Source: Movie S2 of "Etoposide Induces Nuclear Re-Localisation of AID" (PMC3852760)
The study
The authors ask whether DNA damage affects where AID (activation-induced cytidine deaminase, a DNA-mutating enzyme) is found in the cell. AID shuttles across the nuclear membrane but is mostly cytoplasmic at steady state. They treat NIH/3T3 cells with etoposide, a topoisomerase II inhibitor that causes DNA double strand breaks, and follow AID in fixed and living cells.

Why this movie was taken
It is one of several live-cell examples. NIH/3T3 cells were transiently transfected with GFP-AID; the grey signal should be GFP fluorescence, reporting where AID is. No separate nuclear marker is described for this movie. Single panel, widefield, 40x oil objective. The movie starts when 200 µM etoposide is added; the drug is left on for 2 hours, then flushed out and replaced with standard medium. One image every 10 min; the printed clock (hours:minutes) runs from 00:00 to 17:10, so wash-out is at about 02:00. No scale bar is given. Cells can move out of frame or focus.

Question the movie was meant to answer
Where in the cell is GFP-AID during and after etoposide treatment, does its distribution change over time, and what is the condition of the cells?

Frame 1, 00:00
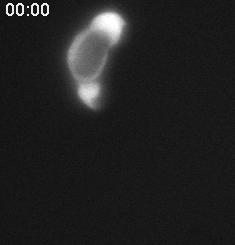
This fibroblast holds GFP-AID mostly in its cytoplasm as etoposide arrives: the large oval that is almost certainly the nucleus is much dimmer than the cytoplasm, which forms a thin rim around it and piles up into a bright cap at each end. That is AID's known resting state, and it is a balance rather than a fixed location. In other work, AID enters the nucleus by active import, is returned by CRM1-dependent export through its C-terminal export signal, and is also held back by cytoplasmic retention; nuclear AID is less stable. Keeping it out limits off-target deamination of the genome.

Etoposide traps topoisomerase II on cleaved DNA, leaving double strand breaks and activating damage signalling. The experiment asks whether that signalling shifts the balance, which would appear as the nucleus filling relative to the cytoplasm. The faint nuclear signal may be some AID inside, but in widefield it also includes cytoplasm above and below the nucleus, so the ratio matters more than its absolute value.

Only one expressing cell is visible; untransfected neighbours would be dark. It is compact, with short, blunt ends rather than long fibroblast processes, so it may be poorly spread, but its smooth outline and intact nuclear exclusion show no overt sign of death. Drug effects cannot have developed yet.

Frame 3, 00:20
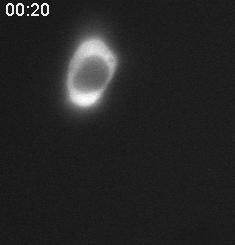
The fibroblast is drawing in its two ends and rounding up, while GFP-AID stays in the cytoplasm. Most of this happens in the first ten minutes: the cytoplasm piled at the poles flows back into a thicker collar around the nucleus, and the last blurred extension at one end is gone by 00:20. The nucleus becomes shorter and rounder, probably because it is less stretched or squeezed as the cell shortens. The brightness at the ends shifts with cell shape, so it probably reflects cytoplasmic thickness rather than AID binding there.

The nucleus remains clearly dimmer than its collar, so there is no sign of net nuclear accumulation. Etoposide can produce breaks and start ATM signalling within minutes in other cells, but any such signalling here has not visibly shifted AID's balance. The rounding is probably actomyosin contraction with weakened adhesion; handling during drug addition or ordinary motility could explain it as well as the drug. The smooth, unblebbed outline argues against apoptosis so far.

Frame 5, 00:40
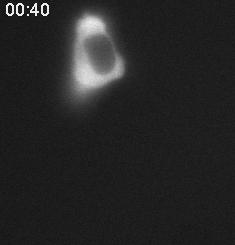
The fibroblast reverses its rounding and becomes polarised and motile, still keeping GFP-AID out of its nucleus. By 00:30 the cell body has shifted and a blurred, out-of-focus extension appears behind it. By 00:40 the cell is a wedge, with a bright lobe at the end facing the direction of travel, a blunt corner on one flank and the extension still trailing. The extension is probably a tail above or below the focal plane. With no neighbour for reference, some of the displacement could be stage drift, but the shape change is the cell's own.

This weakens drug-induced detachment as the cause of the earlier rounding; a motility cycle of contraction and re-protrusion, driven by actin and myosin, fits better. The nucleus narrows again as the cell lengthens, as expected if the cytoskeleton squeezes it.

The nucleus is at least as dim against the cytoplasm as before, so forty minutes of etoposide have produced no visible net nuclear accumulation. Any DNA damage remains unseen here.

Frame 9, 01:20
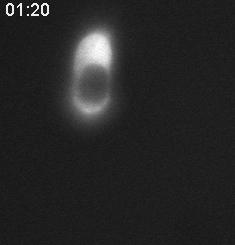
The fibroblast keeps changing polarity without getting anywhere, and its nucleus still excludes GFP-AID. Cytoplasm gathers in a swollen, bright end at 00:50, which shrinks by 01:00 to a small knob on a narrow neck. By 01:10 the bulk lies at the opposite pole with the blurred tail back, and by 01:20 the cell is a compact capsule with one large cap. My earlier reading of directed travel was too strong: this is back-and-forth shape change, probably repeated actomyosin contraction in a weakly anchored cell. Ten-minute sampling may miss faster cycles. Drug stress could contribute, but no untreated cell is available for comparison.

The nucleus rounds and narrows along with the cell, so it remains deformable. Its contrast with the cytoplasm softens at 01:00 and 01:10, then returns by 01:20. A changing thickness of overlying cytoplasm explains this more simply than AID entering and leaving, though a brief shift cannot be excluded. Eighty minutes of etoposide have produced no sustained nuclear accumulation and no clear apoptotic blebbing.

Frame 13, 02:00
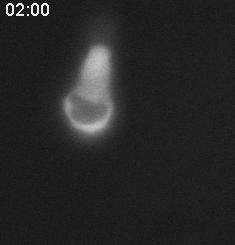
The fibroblast keeps contracting and re-extending through the end of drug exposure, with its nucleus shuffled along the cell and GFP-AID still mostly outside it. By 01:30 the cytoplasm beyond one side of the nucleus has pinched into a blurred lobe, which looks almost separate at 01:40. By 01:50 that pole is a broad cap again, so the lobe was probably joined by a thin or out-of-focus neck rather than shed as an apoptotic fragment. By 02:00 the nucleus sits in a rounded end, apparently flattened or indented where a long column of cytoplasm meets it. Cytoplasm overlapping the nucleus could give the same outline.

The nucleus-to-cytoplasm contrast drops at 02:00, mainly because the nuclear region has brightened by about half since 01:50, while the brightest cytoplasm has dimmed by only about a tenth. The nucleus now reaches about half the brightness of the thick cytoplasm, up from a quarter to a third between 01:20 and 01:50. This could be AID starting to enter, but a similar rise at 01:00 and 01:10 reversed, and overlap or focus could explain it. Two hours of etoposide have not produced clear nuclear accumulation. Wash-out is due about now; whether AID's balance shifts later, as damage persists or is repaired, remains open.

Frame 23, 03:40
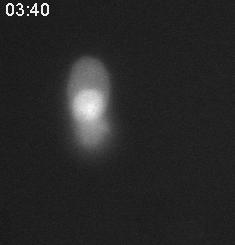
The fibroblast's GFP-AID distribution reverses gradually after wash-out, with the nucleus probably going from emptier than the cytoplasm to fuller. From 02:10 to 02:30 the nucleus is still dimmer than its cytoplasmic rim, but it now reaches about two thirds of the brightest cytoplasm, against a quarter to a third an hour earlier. This time the contrast does not recover: it fades further at 02:40 and the boundary is hard to find by 02:50. A round body begins to stand out at 03:10, is clear at 03:20, and by 03:40 is smaller and about twice as bright as the adjoining lobe. The cell's total GFP falls slightly over the period, which favours relocation of existing AID over new synthesis.

If this body is the nucleus, import now exceeds export and cytoplasmic retention, perhaps because persisting damage signals weaken either one, promote nuclear binding or slow nuclear degradation. A leaky envelope alone should equalise GFP-AID rather than concentrate it, unless something inside binds it. Nuclear shrinkage could add to the brightness.

The nucleus was not traceable throughout, so balled-up cytoplasm overlapping a nucleus in the dim oval lobe remains an alternative. The cell is still changing shape, without clear fragmentation. A lasting bright compartment would support accumulation.

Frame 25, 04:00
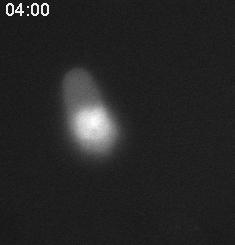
The fibroblast keeps GFP-AID concentrated in the round body, which it carries toward one end as the opposite lobe thins and narrows. By 03:50 the body has moved into the cytoplasm behind it, and by 04:00 it fills most of a broad, bright end. The dim lobe has no brighter cytoplasmic rim, unlike the earlier nucleus, so it is more likely a flattened protrusion than an AID-poor nucleus. Persistence through this shape change modestly favours the body being a nucleus now rich in AID, as sustained import over export, or retention inside, would produce.

Its apparent growth and brightening need not mean further import. The edge facing the rear cytoplasm has blurred, so part of the increase is probably cytoplasm bunching around and over it as the cell contracts. A thick cytoplasmic mound remains possible, although earlier rounding left the nucleus dim. The coherent outline and continued movement show no clear fragmentation or lysis two hours after wash-out.

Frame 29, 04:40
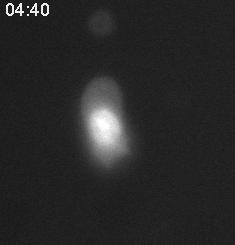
The fibroblast keeps its GFP-AID concentrated in one coherent oval body while the cytoplasm around it keeps remodelling, which strengthens the reading that this body is the nucleus. By 04:20 its border is distinct again, with dimmer cytoplasm on both sides. It stays similar in size, turning rounder at 04:30 and elongated by 04:40, as a deformable nucleus would, while the rear cytoplasm shifts and grows a small corner. A cytoplasmic mound would more likely spread or split during such changes, but without a nuclear marker it is not excluded.

Having lasted about an hour, the enrichment implies that import and nuclear retention outweigh export and any nuclear degradation. The body is brightest around 04:20 to 04:30, but rounding and focus could account for that, so I would not infer a further wave of import.

A faint sphere appears beyond the dim lobe at 04:30 and moves away by 04:40; it is probably an out-of-focus floating cell or debris, since no release from this cell is visible. The cell itself remains intact and mobile.

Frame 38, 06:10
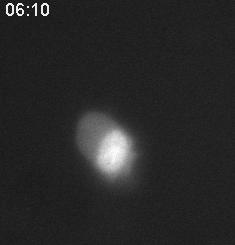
The fibroblast keeps GFP-AID concentrated in what is now very probably its nucleus, four hours after wash-out. When the cell rounds up at 05:10 and again by 06:00, the bright body lies inside a dimmer rim of cytoplasm, the reverse of the dark nucleus and bright collar when it rounded at 00:20. Similar cell shape with opposite contrast makes piled-up cytoplasm a poor explanation, and favours a real shift toward import or nuclear retention over export. Damage signalling may drive this, but neither the signalling nor the breaks are visible.

The nucleus deforms with the cell, from nearly rectangular at 05:00 to round, then oval, and its faint mottling by 06:00 could reflect chromatin or nucleoli, though the resolution is too low to say. Its larger, less intense look at 06:00 probably reflects flattening or focus rather than AID loss.

The cell sends out and retracts a blurred tail between 05:10 and 06:00, then broadens a dim lobe by 06:10. This continued remodelling and the smooth outline show no apoptotic fragmentation.

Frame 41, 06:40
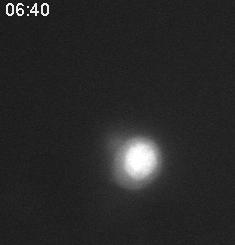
The fibroblast pulls in its dim lobe and rounds up almost to a sphere, keeping GFP-AID concentrated in its nucleus. The lobe is gone by 06:20, yet the cytoplasm gathered around the nucleus stays a dim rim. This is the third rounding with this pattern, so the cytoplasm really does seem to have become AID-poor relative to the nucleus.

The nucleus is broad, oval and faintly mottled at 06:30, then compact, round and much brighter by 06:40. A relaxed, rounder nucleus is thicker along the light path, so the same AID would look brighter in widefield; I would not infer fresh import, and near-saturation hides any internal pattern. Early apoptotic condensation could also shrink the nucleus, but earlier compaction reversed, and the cell's outline is still smooth, with a faint, out-of-focus extension on one side. Mitotic rounding is unlikely to have passed envelope breakdown, which should let AID spread through the cell; the nuclear compartment remains distinct.

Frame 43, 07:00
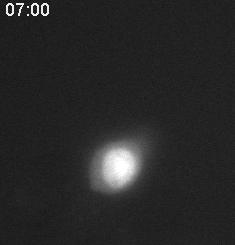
The fibroblast comes out of its rounded state and polarises again, keeping GFP-AID concentrated in its nucleus five hours after wash-out. By 06:50 the faint extension has gone and the cytoplasm pushes a small corner out on one flank. By 07:00 the cell has shifted toward that corner, with a blurred tail on the opposite side, as expected if actin-driven protrusion leads and contraction pulls up the rear. Most of the displacement falls in the last ten minutes, though drift could contribute.

The nucleus broadens and shows faint mottling at 06:50, so the bright compaction at 06:40 was reversible. This weakens early apoptotic condensation and favours shape or focus. At 07:00 the nucleus is brightest toward the tail side, probably because it is thicker there or cytoplasm overlies it, rather than because AID gathers at one site. The cytoplasm remains a dim rim, so the import–export balance shows no sign of returning to its resting state.

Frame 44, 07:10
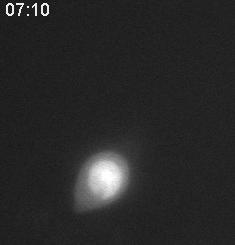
The fibroblast carries its polarisation through, extending the small corner into a broad, pointed protrusion while its blurred tail is almost entirely withdrawn. The whole cell advances the same way for a second interval and takes on a teardrop shape, so front protrusion and rear retraction now look coordinated, probably through actin assembly at the front and myosin contraction behind. This is the clearest directed step for some time, though drift could still add to it and earlier polarity did not last.

The nucleus moves forward with the cell and keeps its GFP-AID, while a rim of dimmer cytoplasm is now visible all round it. The protrusion is dimmer still, probably because it is thin as well as AID-poor. The nucleus has a shallow dent on the side facing the protrusion, perhaps from cytoskeletal pressure, though uneven overlying cytoplasm could look similar. Its slightly lower brightness fits a change in shape or focus better than AID export, since the cytoplasm has not clearly gained what the nucleus would have lost.

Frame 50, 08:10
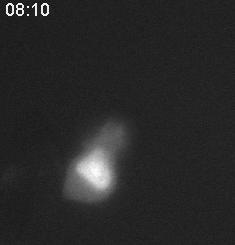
The fibroblast's directed advance stalls as it stretches between two opposing ends, while its nucleus keeps GFP-AID concentrated six hours after wash-out. A short blurred process appears at the rear at 07:20 and is gone by 07:30. By 07:40 a larger lobe extends opposite the pointed front, and it persists through 08:10 as the front becomes blunter. The coordinated front-rear movement I described at 07:10 was therefore brief; protrusion and contraction again compete, probably because neither end anchors firmly enough to dominate.

The nucleus changes from round to oval by 07:50, then becomes angular by 08:10, probably under uneven cytoskeletal tension, although overlying cytoplasm may add to the point facing the rear lobe. Faint dark patches appear inside as its glare softens, possibly nucleoli that exclude AID. Cytoplasm at both ends stays much dimmer, so stretching the cell has not returned AID to its resting distribution. The cell remains in one piece, with no apoptotic blebbing.

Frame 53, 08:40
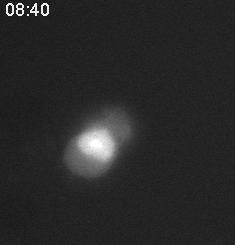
The fibroblast runs through another contraction and re-extension, this time within about twenty minutes, and its nucleus keeps the GFP-AID throughout. At 08:20 the nucleus is pushed against one flank as the opposite side of the cell caves in. By 08:30 the cytoplasm has gathered into a ball, leaving only a faint process. By 08:40 a broad, blurred lobe is out again, so neither end has gained lasting anchorage, consistent with contraction repeatedly overcoming weak adhesion.

The long axis of the nucleus swings from along the cell to across it between 08:20 and 08:30, through rotation, reshaping or both. Its contrast with the cytoplasm drops at 08:30, when the rim looks brighter and the nuclear edge blurs. The sharp contrast returns by 08:40, so thicker cytoplasm and defocus explain this better than a burst of export and re-import. Nearly seven hours after wash-out, AID has not returned to its resting distribution, and the cell shows no fragmentation.

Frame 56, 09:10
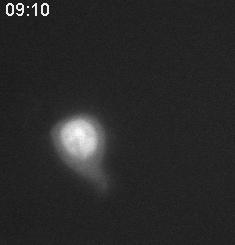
The fibroblast withdraws its lobe, rounds up, then polarises along a new axis, keeping GFP-AID in its nucleus seven hours after wash-out. By 08:50 the lobe is gone and the cytoplasm forms a nearly round rim. By 09:00 one side tapers, and by 09:10 it is a narrow, fading tail, while the nucleus and most of the cell body have moved the opposite way. The tail is probably a rear adhesion being stretched as the body pulls away, although a new protrusion growing out of focus would look similar.

The nucleus looks bent at 08:50, is fuller by 09:00 and forms a smooth oval by 09:10. The bend is probably temporary compression or tilting during contraction; its recovery argues against irreversible apoptotic collapse. Dimmer patches inside at 09:10 again suggest nucleoli with less AID, unconfirmed without a marker. The nucleus still outshines the cytoplasm all round, so the enrichment survives another complete change of shape.

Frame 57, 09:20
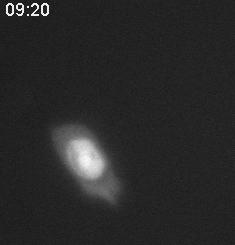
The fibroblast turns its narrow tail into a broad, cytoplasm-filled end and moves its nucleus toward it, still rich in GFP-AID more than seven hours after wash-out. The tail has widened into a sharper, pointed lobe and its tip lies farther out, so my preferred reading at 09:10, a rear adhesion being stretched, now looks wrong: it was more likely a new protrusion partly out of focus. The nucleus shifts farther than either end of the cell, leaving a cap of cytoplasm behind it, so stage drift alone cannot explain the move. Actomyosin pulling from the newly anchored end is a plausible cause.

The nucleus elongates along the cell's axis, as expected if the cytoskeleton squeezes it from the flanks. Its brighter centre and dimmer flank probably reflect uneven thickness or internal structure, which widefield cannot separate. Both cytoplasmic ends remain much dimmer, the opposite of the bright caps at 00:00, and the outline shows no blebbing.

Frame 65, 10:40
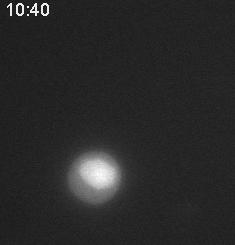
The fibroblast rounds up twice and this time stays nearly spherical, with GFP-AID still concentrated in its nucleus by 10:40. At 09:30 the pointed end fades to a thin tail as nucleus and body retreat from it, so the firm anchorage I proposed at 09:20 did not hold. After a sphere at 09:50, a two-cornered lobe appears at 10:00, and by 10:10 the body has drawn up toward it. The cell is round again from then, perhaps because adhesion is weakening.

Nuclear contrast almost vanishes at 09:50 and 10:10. Ten-minute recovery at 10:00, far quicker than the original accumulation, favours defocus and overlying cytoplasm over release and re-import, though transient leakage cannot be excluded. Mitosis is unlikely: one nucleus returns, with no division.

The nucleus at 10:40 is compact, off-centre and very bright. Early apoptotic condensation is possible, but similar compaction reversed before, and the outline shows no blebs.

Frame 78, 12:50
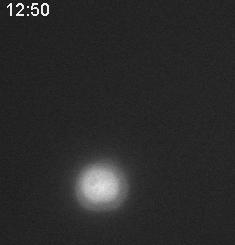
The fibroblast goes through one more brief extension and then stays rounded, with GFP-AID still concentrated in its nucleus almost eleven hours after wash-out. At 10:50 it stretches into an oval and pushes a dim, blunt lobe out beside the nucleus. The lobe is withdrawn by 11:00, and from then to 12:50 the outline changes only slightly, with no lobe or tail, the longest such spell so far. The cell could therefore still protrude at 10:50, but could not hold the extension. Weakened adhesion or failing protrusion would both explain this; accumulated drug stress is a plausible cause, but unproven.

The nucleus shifts from one side of the cell to the other, mostly by 11:40, and turns from a compact oval into a broader, rounder body. A loosely attached cell rolling as a whole could produce this, as could movement of the nucleus inside it. The broadening weakens the early apoptotic condensation I raised at 10:40. Its peak brightness falls by about an eighth while the whole cell's signal falls only a few percent, and the cytoplasm remains a dimmer rim without an obvious gain, so changed orientation or focus is likelier than export or bleaching. Retained fluorescence and a smooth edge show no lysis or blebbing, and the distinct nucleus argues against mitotic arrest.

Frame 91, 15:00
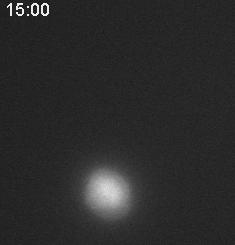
The fibroblast remains rounded and keeps GFP-AID enriched in its nucleus thirteen hours after wash-out, although the boundary between nucleus and cytoplasm is becoming harder to see. The nucleus keeps moving off-centre: by 13:10 it sits against one side with a flattened or dented face toward a thick crescent of dimmer cytoplasm, then it rounds again and the crescent changes sides by 14:00 and 14:20. A weakly attached cell rolling as a whole would explain this, as would cortical contraction moving the nucleus inside it. Neither a tail nor a lasting protrusion appears, so the cell has not resumed its earlier shape cycles.

At 15:00 the nuclear edge fades gradually into the cytoplasm. The cell's own margin is softer too, so defocus or overlap is likelier than export, but a slow leak through a failing envelope cannot be excluded. The retained fluorescence argues against lysis, and no fragments or blebs are visible, although prolonged rounding suggests a poorly adherent, probably stressed cell.

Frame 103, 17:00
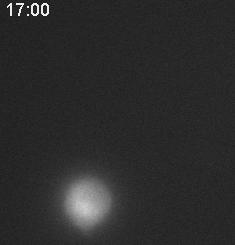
The fibroblast survives as a rounded, intact cell fifteen hours after wash-out, still pushing out short processes, but the strong nuclear enrichment of GFP-AID is no longer clearly resolved by the end. At 15:20 the nucleus stands out again against a dimmer rim, so the fading at 15:00 was mostly focus or overlap. After softening at 15:40, a bright off-centre body reappears at 15:50, as the cell sends a blurred process out on the same side and leaves a dim cytoplasmic cap opposite. From 16:00 the contrast weakens again, and at 16:20 and 16:40 it stays low although the cell margin is fairly sharp, so defocus alone explains this less well. Cytoplasm lying over the nucleus in a rounded cell could mask it; partial export or leakage through a weakened envelope would also even out the signal. Total brightness falls by only a few percent, so bleaching or AID turnover accounts for little of the lost contrast.

No dark nucleus reappears, so AID has not visibly returned to its resting distribution. The process at 15:50 is gone by 16:00; another short one appears at 16:30 and is gone by 16:40. With the small corners at 16:20 and a short point by 17:00, they show that the cortex still protrudes and retracts, probably through actin and myosin, without renewed spreading, fragmentation or lysis.

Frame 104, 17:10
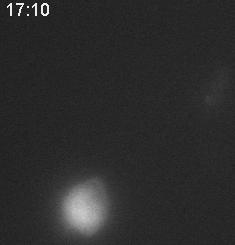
The fibroblast ends the movie still alive-looking and changing shape, with GFP-AID probably still richer in its nucleus. In the last ten minutes it goes from nearly round to a blunt teardrop, pushing a dim corner out on the side opposite its short point. A broad brighter body now lies off-centre, with dimmer cytoplasm along one flank and in the corner. This modestly favours masking by overlying cytoplasm over complete loss of enrichment in the 16:20 to 17:00 frames, although a thicker cell centre could look similar and partial export or leakage remains possible.

Fifteen hours after wash-out, no dark nucleus has returned, so recovery of AID's resting balance is not seen. The new corner shows that the cortex can still deform, probably through actomyosin, without blebbing or lysis. A very faint, blurred object far from the cell is probably a weakly expressing or out-of-focus neighbour, or debris; it has no visible link to this cell.

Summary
AID's location is a balance: other work shows that import, CRM1-dependent export and cytoplasmic retention normally leave most of it cytoplasmic (PMC2907397). This fibroblast starts that way at 00:00, with a dark nucleus between bright cytoplasmic caps, and shows no clear nuclear accumulation through two hours of etoposide. The contrast then reverses in steps. From a quarter to a third of the brightest cytoplasm at 01:20 to 01:50, the nucleus rises to about half at 02:00 and two thirds at 02:10 to 02:30. Its boundary is lost by 02:50, and a bright body stands out by 03:20. That body is very probably the nucleus, because it stays coherent and deformable through many shape changes and has a dimmer rim whenever the cell rounds; in a companion movie, a cell with a nuclear marker makes the same switch between about 02:10 and 03:10. GFP-AID stays enriched there for hours, as import or nuclear retention exceeding export would produce. Meanwhile the cell repeatedly contracts and re-extends, makes a last sizeable extension at 10:50, then stays rounded apart from short processes at 15:50 and 16:30. Enrichment is clear until about 15:30 and again at 15:50, ambiguous from 16:00 to 17:00, and probable at 17:10. The cell shows no lysis, apoptotic fragmentation or division.

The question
Partly answered. GFP-AID is mainly cytoplasmic during treatment, evens out between about 02:10 and 02:50, and is nuclear by 03:20 to 03:40. It remains so through at least 13:00, as 07:00 and 09:20 show well; the last 70 minutes are ambiguous, but no dark nucleus returns. The cell remains intact and able to change shape to 17:10, though prolonged rounding suggests stress. The movie cannot show that DNA damage is the cause: it contains one overexpressing cell, with no nuclear marker, damage marker or untreated control, and the medium change comes at about the start of the shift. The companion movies also lack an untreated control, but in one a nucleus fills steadily from 01:00 to 01:50, before wash-out, so medium exchange is not needed for the shift. It also cannot separate faster import from slower export, nuclear trapping or slower nuclear degradation.

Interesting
First, the shift is late and takes roughly an hour and a half, from about 02:00 to 03:40. Companion cells switch at different times, and one keeps a dark nucleus to the end of its movie. A damage threshold that each cell crosses at its own time could explain this; I am fairly sure of the timing, not the cause. Cell type may also matter, since etoposide did not significantly relocate AID in lymphoma B cells (PMC4914351). Vehicle controls, ATM or ATR inhibitors, and imaging with a 53BP1 reporter and nuclear marker would test it.

Second, enrichment outlasts the drug by many hours. Untreated fibroblast lines show spontaneous nuclear AID pulses, but these last about 30 minutes and occur in about a tenth of cells per day (PMC6411215), so one such pulse is a poor explanation. Persisting breaks, impaired export or nuclear binding could sustain it; I am confident of persistence, unsure of mechanism. Photobleaching the nucleus or cytoplasm, with an export reporter alongside, would separate these.

Third, shape cycling ends in lasting rounding from 11:00 while AID is still nuclear. Failing adhesion or drug stress is plausible, and a link to AID is only a guess. I am confident of the rounding. Etoposide-treated cells expressing GFP alone or catalytically dead GFP-AID, with adhesion and caspase reporters, would show whether AID activity contributes.

